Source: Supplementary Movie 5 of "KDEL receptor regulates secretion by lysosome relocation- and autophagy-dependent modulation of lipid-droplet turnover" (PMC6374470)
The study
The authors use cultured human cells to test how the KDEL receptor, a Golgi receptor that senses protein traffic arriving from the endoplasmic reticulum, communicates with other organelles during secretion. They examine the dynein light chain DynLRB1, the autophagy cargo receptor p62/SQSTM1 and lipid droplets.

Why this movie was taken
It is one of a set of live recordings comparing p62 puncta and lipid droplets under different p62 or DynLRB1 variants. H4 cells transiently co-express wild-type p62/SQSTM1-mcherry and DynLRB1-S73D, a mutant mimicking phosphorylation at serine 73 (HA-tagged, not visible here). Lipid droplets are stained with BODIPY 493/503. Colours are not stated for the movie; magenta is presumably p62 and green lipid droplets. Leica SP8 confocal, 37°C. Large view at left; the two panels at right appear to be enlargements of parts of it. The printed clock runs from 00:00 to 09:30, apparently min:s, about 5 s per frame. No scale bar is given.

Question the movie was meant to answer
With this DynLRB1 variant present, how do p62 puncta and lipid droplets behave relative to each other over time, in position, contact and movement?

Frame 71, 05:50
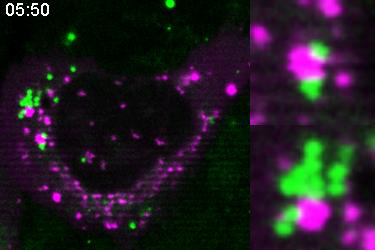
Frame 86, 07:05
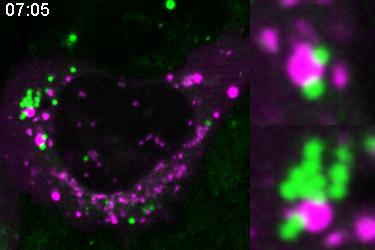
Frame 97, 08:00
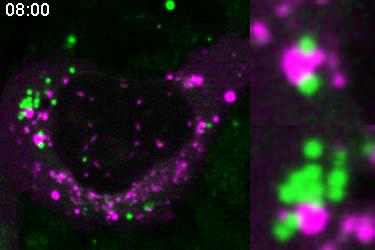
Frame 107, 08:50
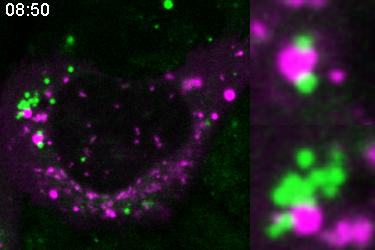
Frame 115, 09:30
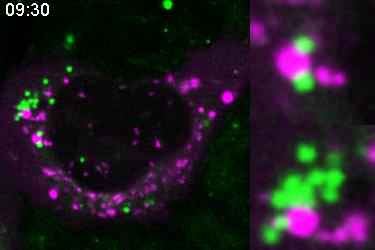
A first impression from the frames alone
Docked droplets slide over the p62 body without letting go, as its outline bulges. Seen: the upper droplet starts on the shoulder facing the neighbouring punctum. After about 07:35 it moves toward the top of the body while p62 bulges into the vacated side (07:50-08:05). The lower droplet largely keeps its place and both contacts persist, so rigid rotation is a poor explanation. Known: p62 can form condensates in cells. Inference: the contact may behave like a mobile adhesive or wetting interface, with many weak renewable links, rather than a fixed tether. A membrane-bound p62 structure carrying laterally mobile links would look similar.

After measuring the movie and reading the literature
Lipid droplet shifts around p62 body, staying attached
In one cell, one lipid droplet touching a large p62 body shifted about 0.3 micrometres around its rim in 10-15 seconds without visibly parting from it as a p62 lump appeared at its side; similar angle changes occur in other movies, and one optical plane cannot tell sliding from tilting.

Neither sliding nor wetting can be tested with this recording: it has one plane, clipped p62 signal and no membrane marker. What can be checked is whether the droplet moves and whether the outline changes.

It does move, once, on the single isolated trio in this cell. The upper droplet's largest jump relative to the lower falls at frame 92->93, and its largest three-frame shift, about 0.3 µm, at 92->95 (scale estimated from Fig. 8e). Its angle goes from about 38° to 68° while the lower stays near -65°, and both stay visibly apposed. A separate tracker on the main view finds the same pair and frame.

Two features make this more ordinary than the stills suggested. First, the fast step returns the droplet near its starting angle after minutes of slow drift the other way. Second, close droplet-p62 pairs change angle elsewhere: by over 25° in 3 of 11 pairs in S5, 1 of 3 in S1, 3 of 4 in S2 and 15 of 35 in S3, the mutant said not to interact; S4 gave no pairs. Closeness is not proven contact and crowded tracks may switch, but the counts give no support for a special property of this trio or of DynLRB1-S73D.

The bulge is real in outline, 17.5 to 30 px by frame 94. A faint p62 streak was already at that flank, so other p62 material may be arriving. The evidence is limited: the rise in summed p62 is about 2.4 SD and ranks fourth of 113. Of five bump episodes, two fall beside the two largest steps, and these may be one bump; three do not. That the lump pushed the droplet is therefore a guess.

Rigid in-plane rotation is excluded, but tilt is not. A rigid triangle fits if heights reach about 0.4 µm and fits poorly below 0.25 µm, with errors I assumed. The upper droplet dims slightly at the step. In S2 a similar migration comes with defocus.

The paper shows this trio as a still and reports contact number and joint speed. Its FRAP of p62-wt puncta in HeLa recovers to about half in 280 s, and p62 bodies are described as low-liquidity gels. The nearest p62-droplet structure in print is static. What remains is one carefully measured position change, best read as jostling of a lasting apposition. Fast 3D imaging at unsaturated gain with a lysosome or LC3 marker would decide.

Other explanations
A. Trio tilts out of plane as a unit, other p62 material in projection (about 0.25). For: with free heights a rigid triangle fits epoch means for circle-fitted centres (chi2 1.9, heights to about 13 px, 0.4 µm); the upper droplet dims. Against: poor fit with heights capped at 0.25 µm (chi2 33); lower peak constant. Errors in this fit were assumed by me and the other centre definition gave a meaningless free solution. Only in-plane rotation is excluded.
B. Sliding on a mobile wetting interface of a p62 condensate that itself deforms (about 0.12). For: round body, transient bumps, apposition kept. Against: not testable with clipped signal; p62-wt FRAP in HeLa, without DynLRB1-S73D, reaches only about 0.55 in 280 s; p62 bodies are called low-liquidity gels elsewhere; angle changes in S182A pairs suggest they need no special adhesion.
C. Membrane-bound p62 autophagic structure with fusing or budding carriers (about 0.13 as a separate account). For: tails and strings in S5 frames 8-16 and S2 frame 100. Against: no marker in these movies.
D. Acquisition or display artefact alone: rejected; droplets move relative to each other in a fixed crop.

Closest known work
Nearest: PMC6374470 (source, opened): same trio, contact and joint movement. What is left as new: only the position change round the body, seen once with care.
PMC12669770 (opened, keyword passages): p62 layers enwrapping lipid droplets of about 520 nm in ATG5-depleted RPE1 cells by cryo-tomography; same partners, static and wrapped.
PMC5614958 (opened, keyword passages): p62 and LC3 colocalise with droplets after ethanol; no surface motion in the passages read.
PMC7782522 (opened, keyword passages): p62 bodies are low-liquidity gels that move and occasionally fuse; no droplet sliding in the passages read.
PMC13256346 (opened, keyword passages): theory of mobile tethers in condensate wetting and migration.
PMC10643672, PMC5939046 (not opened, abstract openings only): vesicles gather at p62 bodies; p62 droplets are liquid-like and fuse.

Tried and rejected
Bump pushes droplet as a rule: not supported, 2 of 5 episodes and those possibly one bump. Added p62 as proof of a docking punctum: downgraded, the rise is about 2.4 SD with three larger or equal changes elsewhere. Excluding rigid tilt: failed. Droplet angle alone: bumps pull the body centre, so I used relative droplet positions. S2 as a clean repeat: rejected for defocus. Specificity to S73D: not supported, close pairs in S1, S2 and S3 also change angle. Detach and re-dock between frames or below resolution: cannot be excluded.

